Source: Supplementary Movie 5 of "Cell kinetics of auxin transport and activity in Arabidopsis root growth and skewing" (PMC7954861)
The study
The authors switch on auxin synthesis in chosen cell types of the Arabidopsis thaliana root, or add auxin from outside, and track growth and movement of the root at cell level. One movement they study is skewing, in which the growth direction of the root deviates from the direction of gravity.

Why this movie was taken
It is a long-term check of root tip motion on a vertically positioned confocal microscope (20x objective) that tracks the tip. Two wild-type (Col-0) roots are shown side by side: mock-treated (left) and treated with the synthetic auxin NAA, given as 1 µm, presumably 1 µM (right). Images are greyscale, with no fluorescent marker described; according to the legend, black spots mark cells ablated with a UV laser, used as position marks. Solid black areas are frame regions without image data. Methods give 10-12 min between images for this setup; the printed clock runs from 0.0 to 25.4 h. Scale bars 33 µm, drawn separately for each panel.

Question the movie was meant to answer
How does the root tip, including its meristem zone, move and grow over about a day, and does NAA treatment make any difference?

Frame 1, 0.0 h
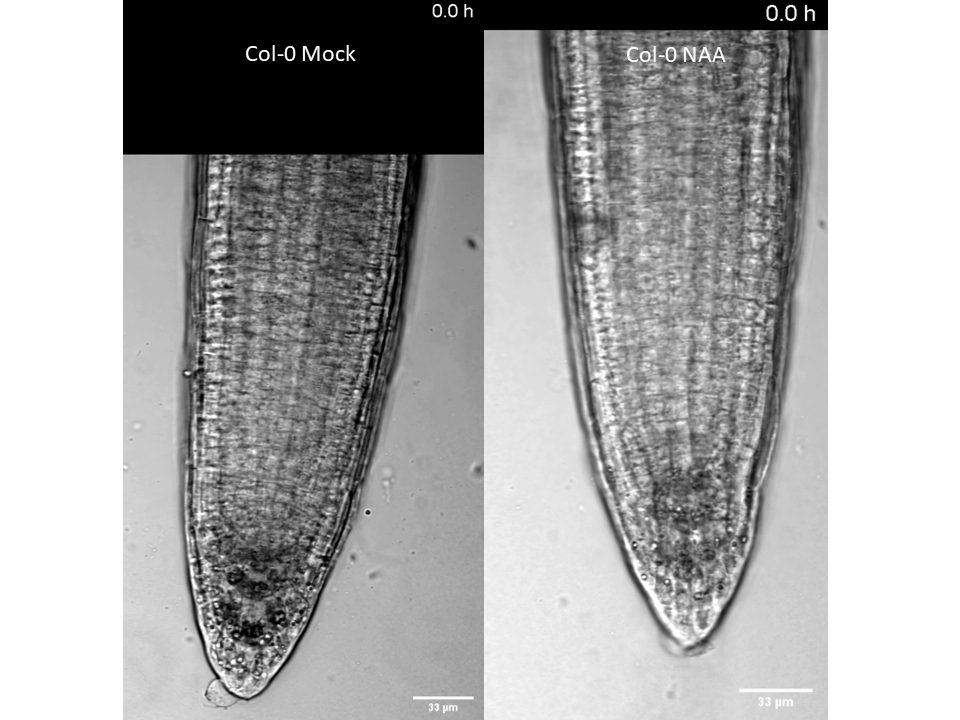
Each root tip is a growth machine fed by its meristem: files of small cells divide around a stem cell niche behind the root cap, and their descendants later elongate further shootward, pushing the tip forward. Both roots show only this young part, with short, stacked cells in straight files, no root hairs and no long cells, so the main elongation zone probably lies out of view.

The cap covers each apex. Its columella cells normally sense gravity through sedimenting starch-filled amyloplasts, probably among the granules seen here, and PIN carriers then send auxin back along the lateral cap and epidermis. Unequal auxin on the two flanks bends roots, since high auxin inhibits root cell elongation. NAA enters cells largely by diffusion, so it could slow growth and blunt these differences; the movie tests whether tip movement changes.

At the start, both meristems look intact and similarly wide once their separate scale bars are considered. A thin-walled cell hangs from the mock cap and a smaller remnant from the NAA cap, consistent with normal shedding. Dark patches near the niche and columella may be laser-killed cells, though dense starch could contribute. The mock tip leans slightly, but one frame cannot show bending or any NAA effect.

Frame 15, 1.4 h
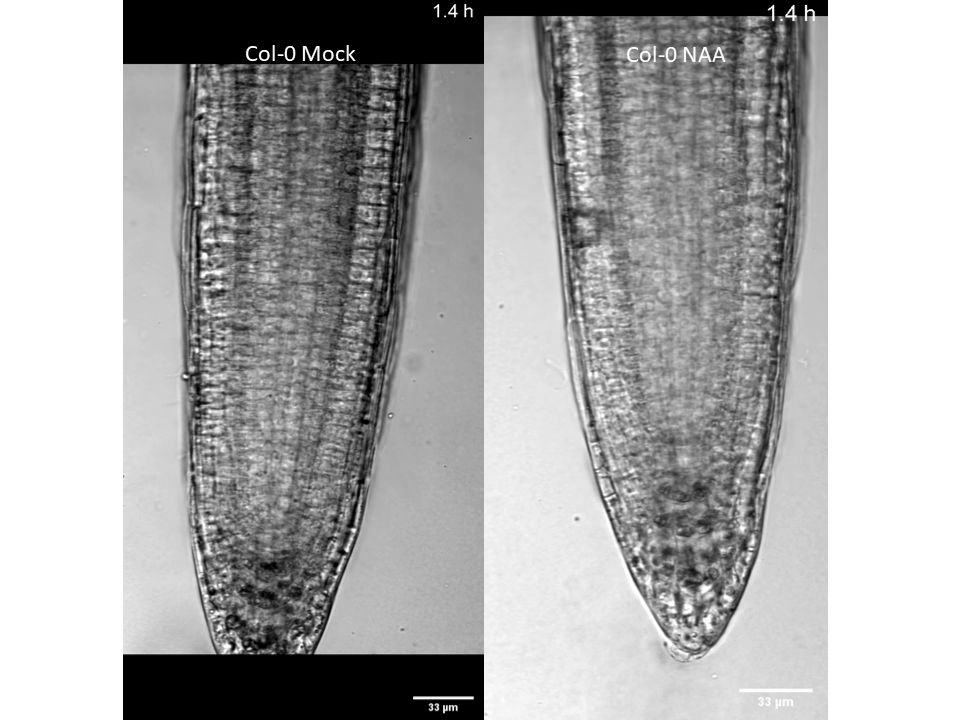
The mock meristem lengthens from within and begins to turn about its own long axis. Small cells enlarging and dividing stretch its visible tissue by about 8% in 1.4 h, a little faster shootward than near the cap. At the same time its lengthwise cell files slide slowly sideways between the flanks, roughly 4-6 µm per hour, while the outline stays put. Files on a cylinder would shift this way if the root rotated; a focal change alone would not carry them steadily sideways. Most forward thrust normally comes from faster elongation further shootward, which these tip-following views cannot show.

The NAA meristem stretches less, about 3-4% between its dark flank cell and the niche, and its files keep their places. Auxin-restrained expansion is a likely cause. Both roots stay intact and nearly straight, although the mock lean eases by 1-2°; the mock apex is now cropped, so its shedding cannot be followed.

The dark columella patches have resolved into clustered bodies, so I now favour starch-filled amyloplasts there. The NAA root's flank cell, persistently dark, is a better candidate for laser ablation.

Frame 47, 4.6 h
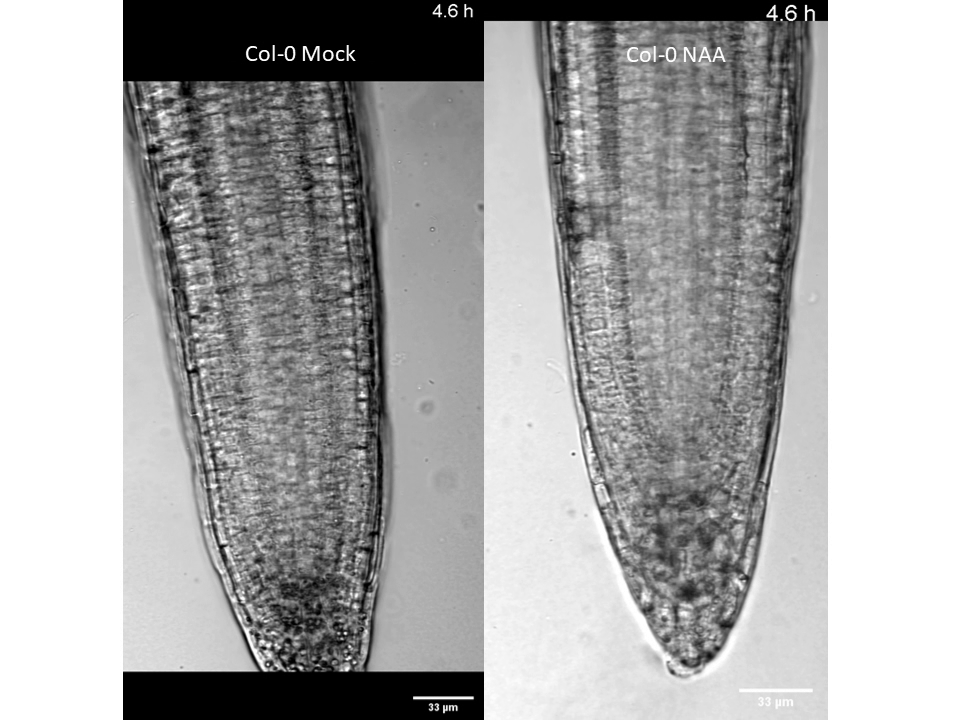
The mock root changes its growth direction while rotating about its long axis; the NAA root does neither. The mock meristem swings steadily from a lean of roughly 3-4° to one side, through upright near 3 h, to about 6-7° on the other side by 4.6 h. Meanwhile two sets of its cell files cross the root in opposite directions at roughly 8-14 µm per hour, as near and far faces of a turning cylinder would, which implies at least about 10° of rotation per hour. Stretches nearer the tip and further shootward shift alike, so the young tip is probably twisted and carried by cells elongating behind it. Such twisting accompanies skewing in Arabidopsis, where files spiral in the elongation zone (PMC11579438). Rolling of the whole root is also possible.

The mock tissue lengthens about 18% in 3.2 h, the NAA meristem only about 5%. The NAA files stay parallel and its heading holds within about 1°, in line with auxin restraining both growth and rotation, though one root proves little.

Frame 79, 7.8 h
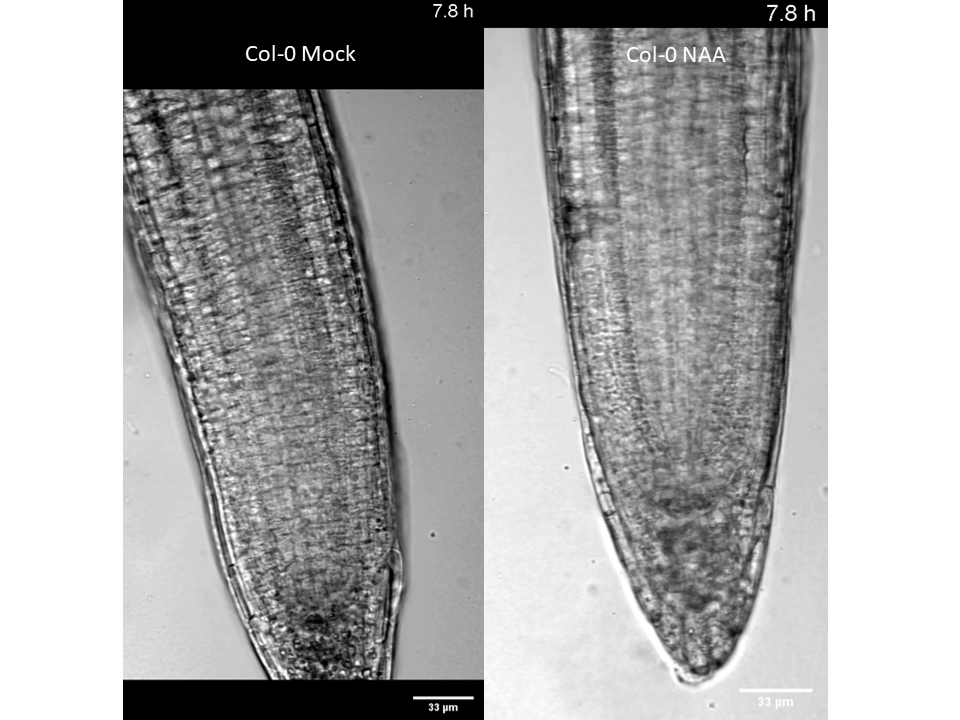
The mock root completes its axial rotation, carries its swing to a peak and begins to turn back. Its files keep sliding across the root until about 6.5 h and then run parallel and still, close to the time the lean peaks at roughly 15° (6.2-6.6 h); by 7.8 h the lean has eased to nearer 11-12°. Rotation and swing may therefore share one cause, such as twisting growth further shootward. The axis is now gently curved, with the apex closer to upright than the tissue behind it. The upper flank lengthens more than the lower, by roughly 15% against 10-12% in 3.2 h, so the visible young tissue itself bends. If gravity points down the frame, this is what extra auxin sent by the columella to the lower flank would do. A lateral root cap cell is lifting off the upper flank near the apex, consistent with normal cap turnover.

The NAA root neither rotates nor turns by more than about 1°. Its meristem lengthens only about 2% in 3.2 h, less than half its pace in the preceding hours, while the mock tissue gains about 15%.

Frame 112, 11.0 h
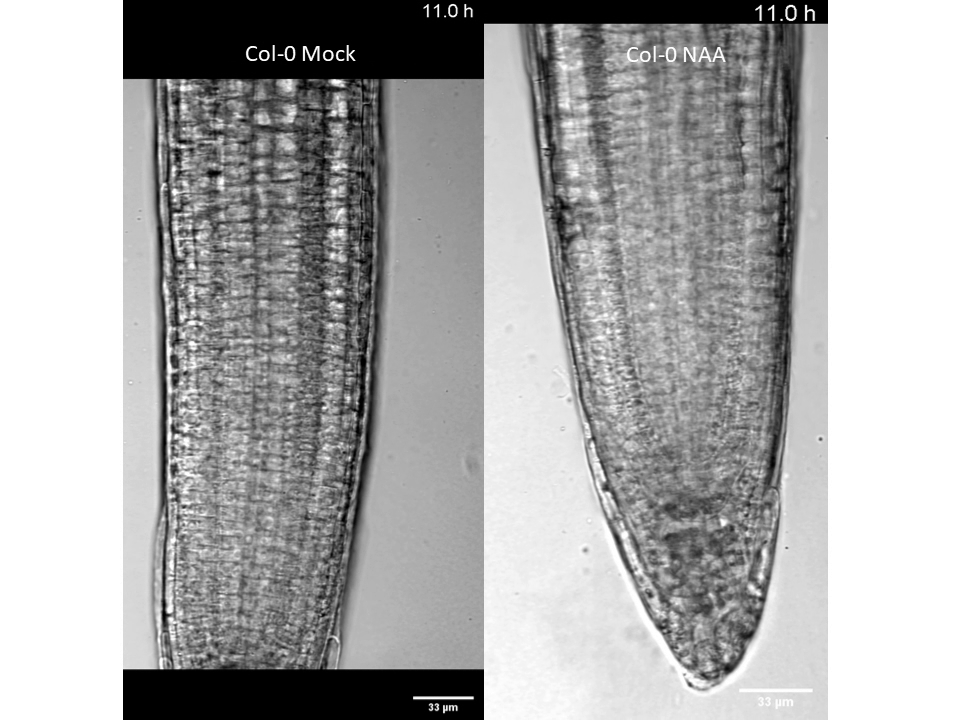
The mock root finishes its correction and starts to overshoot, without turning about its axis again: its cell files now stay in place. Its meristem eases from a lean of about 11° at 7.8 h to 2-3° by 9.4 h, then slows as it passes upright. By 11.0 h its older tissue runs nearly straight down while the younger end points roughly 5° to the opposite side. The flank that was lower now lengthens slightly more than the other, which tends to flatten the old curve rather than drive the swing. Most of the turn is therefore probably made by unequal elongation further shootward. Fast turning followed by slowing fits a gravitropic correction that weakens near vertical; an internal growth oscillation would look similar. This second reversal weakens the idea of steady one-way skewing. Lateral root cap cells loosen on both flanks near the apex, as in normal turnover, and the columella has almost left the view.

The NAA root stays far steadier, with only a late tilt of 1-2°. Its meristem lengthens about 2-3% in 3.2 h while the mock tissue gains about 23%, so expansion remains strongly restrained.

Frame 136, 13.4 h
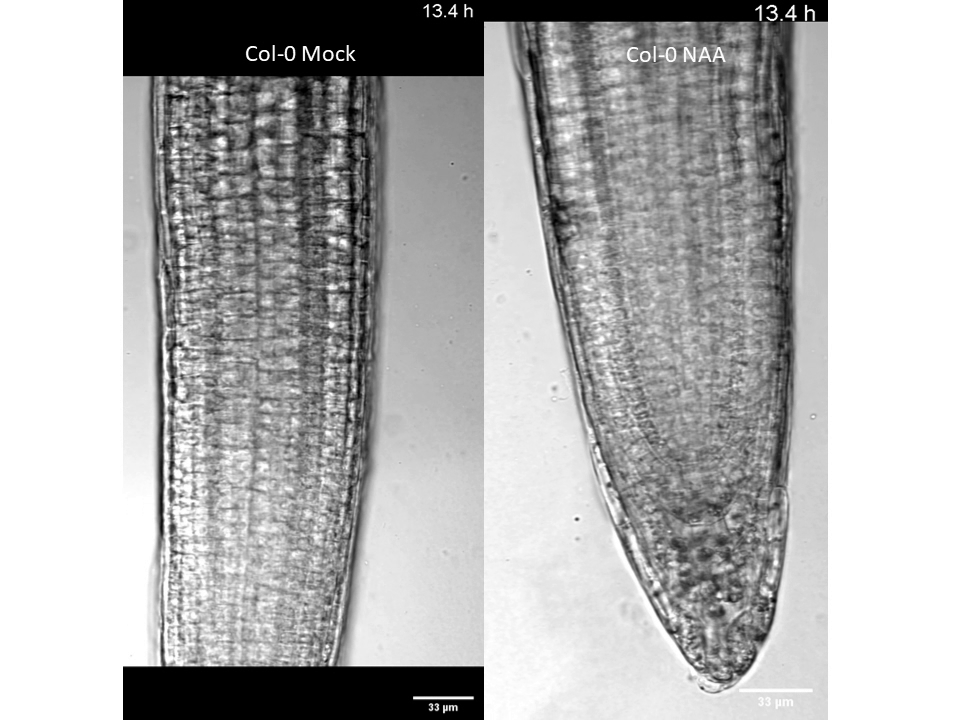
The mock root has stopped turning but not growing. Its young end still points only 3-5° past upright, with its older tissue nearly straight down, so the overshoot has neither grown nor clearly reversed, and both flanks lengthen equally, about 19% in 2.4 h. After two reversals, this pause fits a gravity response near its set point: the columella receives little tilt signal, so auxin on the two flanks is probably almost equal again. A slow turning point in a growth oscillation remains possible. The loosened cap cells are carried gradually out of view as tracking lags, so the apex itself cannot be judged.

The NAA meristem is at its slowest, lengthening only about 1-2% between its dark flank cell and the niche. Auxin-restrained expansion is a likely cause, though ageing of the root could contribute. Its axis drifts about 2° further in the same direction as before, to roughly 5°, slowly and without a sharp bend. A lateral root cap cell bulges from one flank as its neighbours loosen, so cap turnover apparently continues despite the slow expansion. The granular columella remains intact.

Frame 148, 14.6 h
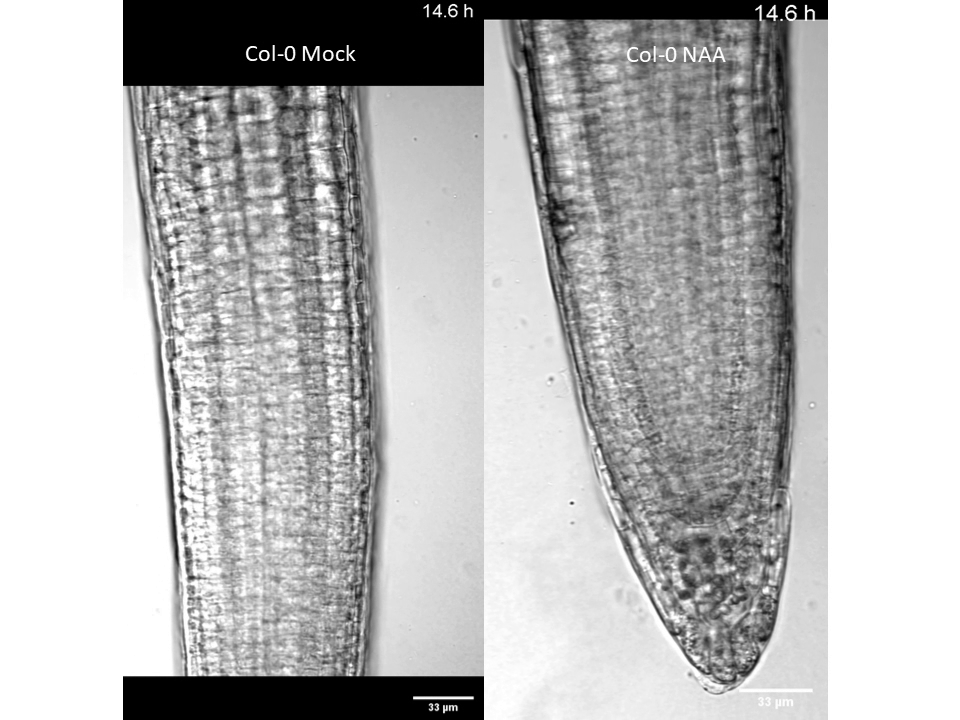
The mock root turns again, back toward the side of its earlier 15° lean, so the pause was a turning point rather than a settled heading. Its young end swings gradually from about 3° past upright to roughly vertical, perhaps 1° beyond, while the older visible tissue goes from straight down to a lean of about 4°. Both parts rotate by a similar amount, the gentle curve between them persists and the two flanks lengthen equally, about 9% each, so this meristem is mostly carried around, probably by unequal flank elongation shootward of the view; slippage is harder to exclude. Correction of the small overshoot would look like this, as would an oscillation with shrinking swings. Some inner meristem cells now show round nuclei in short, boxy cells, revealed by a focal shift rather than by growth.

The NAA root tips slightly further in its own slow one-way drift, by up to 1°. Its meristem still lengthens, but by only about 1% in 1.2 h, a small fraction of the mock pace, and the bulging cap cell stays attached.

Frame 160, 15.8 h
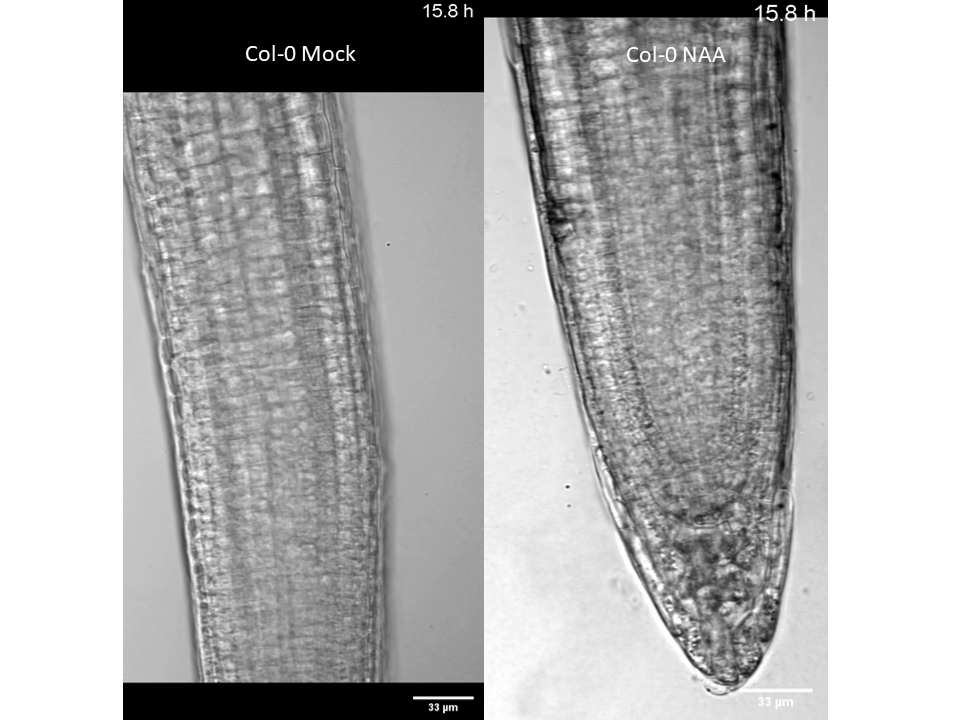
The mock root keeps swinging toward the side of its earlier 15° lean, and is still mostly carried round from behind. Over 1.2 h the older visible tissue and the young end both turn by about 3-4°, so the gentle curve between them hardly changes. The two flanks lengthen almost equally, about 9%, with at most about a 1% advantage on the convex side. Unequal elongation strong enough to drive this swing is therefore probably shootward of the view. The younger tissue again stays nearer upright than the tissue behind it, as at 7.8 h, which would fit a gravity-sensing tip resisting the swing. The cell files keep their places between the flanks, so unlike the first swing this one comes without detectable axial rotation. This movement well past upright favours an oscillation or repeated overshoot over settling.

The NAA root turns by less than 1° and lengthens about 1% over the same 1.2 h, and the bulging cap cell stays attached. Its columella granules look rearranged, but a focal shift could explain that.

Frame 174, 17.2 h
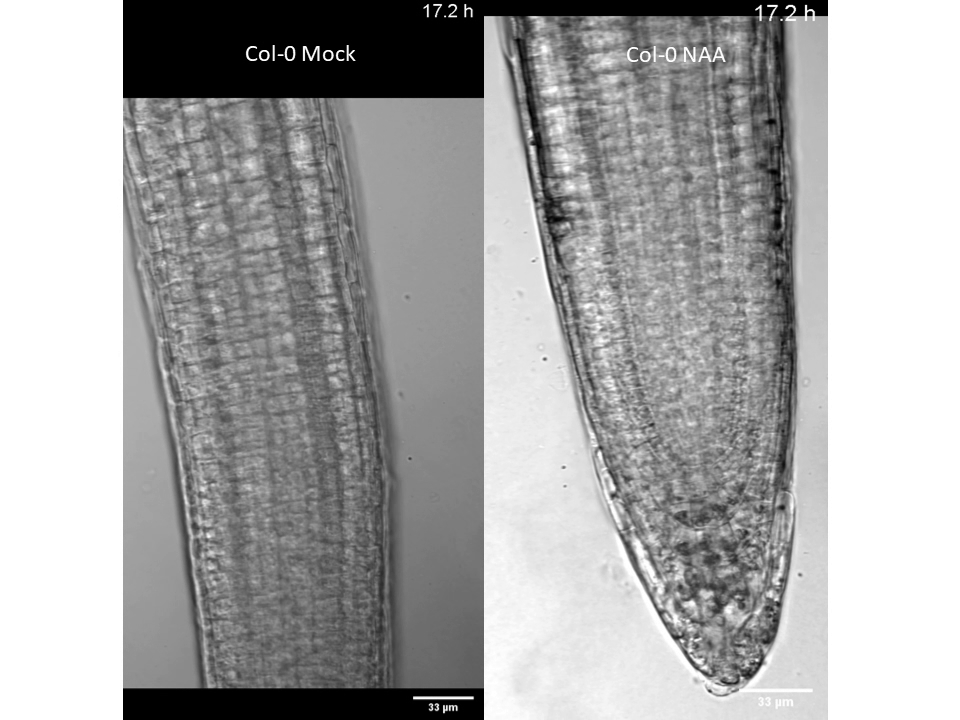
The mock root still leans toward the same side, but its swing has slowed. Its older tissue creeps by only about 1-2° over 1.4 h, to roughly 12° at the shootward end of the view, while its younger end stays near 3-4°. Much the same tissue has therefore curved very slightly more. The convex flank has probably lengthened a little more than the concave one, though the difference is within about 0.5% of a total near 10%, with the younger cells resisting the tilt. The slowing comes near the size of the earlier 15° lean, which could mean another turning point, but no reversal has begun.

The NAA root stays close to its tilted course and lengthens only about 1% between its dark flank cell and the niche. Cap cells are still loosely attached, and the columella keeps its granular cells. A dark lens-shaped patch at its upper edge, near the stem cell niche, is clearer now, but a focal shift may explain this and its identity is uncertain.

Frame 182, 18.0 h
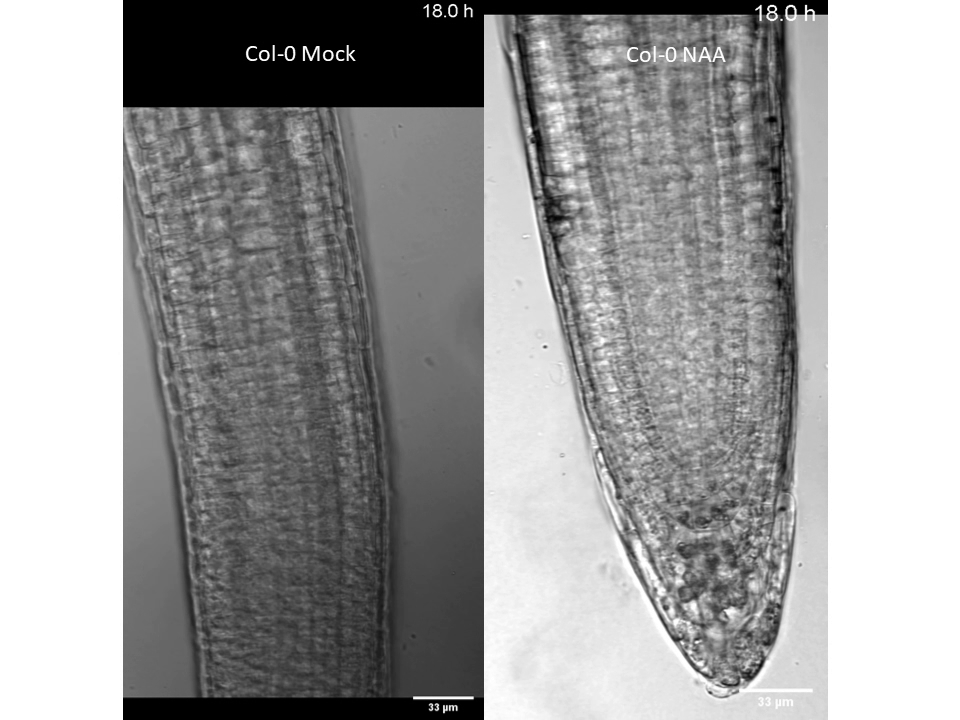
The mock root has stopped its swing. Over 0.8 h its older tissue keeps a lean of about 12° and its younger end stays within a few degrees of vertical, so the curve is held rather than deepened. Flank cross-walls remain beside the same surface bump, so this is the same tissue. Its two flanks elongate almost equally, about 7% each, with probably too little auxin difference to bend it further. As the earlier 15° lean also paused before reversing, this may be another turning point, but no return is visible yet.

The NAA root keeps its heading and lengthens slowly, just under 1% near the niche and nearly 2% shootward of its dark flank cell. Nearby particles slip shootward by roughly 5 µm, so the tip may also creep forward through growth further behind, although particles can drift on their own. In the columella, the granular bodies are sharper, and the lens-shaped patch above them now looks granular too, perhaps an upper columella layer with plastids; a focal shift could explain this.

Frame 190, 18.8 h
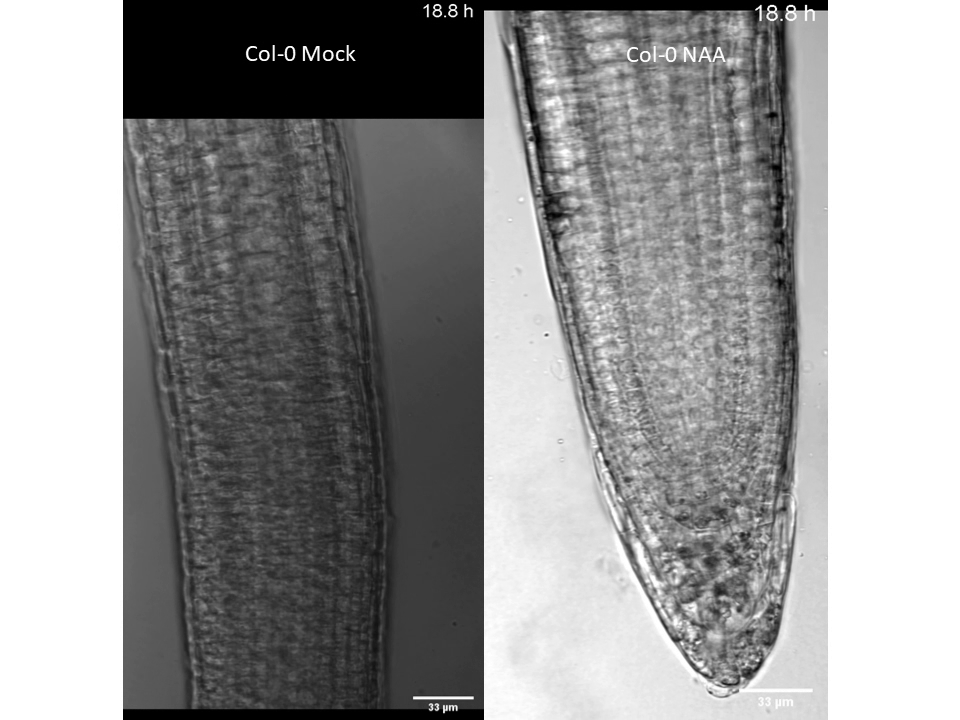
The mock root begins to turn back toward upright, mostly as a unit. Over 0.8 h its older and younger visible tissue both rotate by about 1-2°, and the curve between them flattens very slightly. Its two flanks lengthen almost equally, about 7% each, so the bending that starts this return is probably happening further shootward, out of view. Elongation is graded along the axis instead: tissue at the shootward end stretches about 10% while the younger end stretches about 5%, as expected where cells leave the meristem. A gravity correction acting through the flank auxin difference in the elongation zone would look like this, but an internal oscillation could produce the same turn.

The NAA meristem keeps its heading and lengthens by just under 1%, with nearly 2% shootward of its dark flank cell. Several particles again slip shootward, by roughly 5-7 µm, supporting slow forward creep driven by growth behind this zone, though drift remains possible.

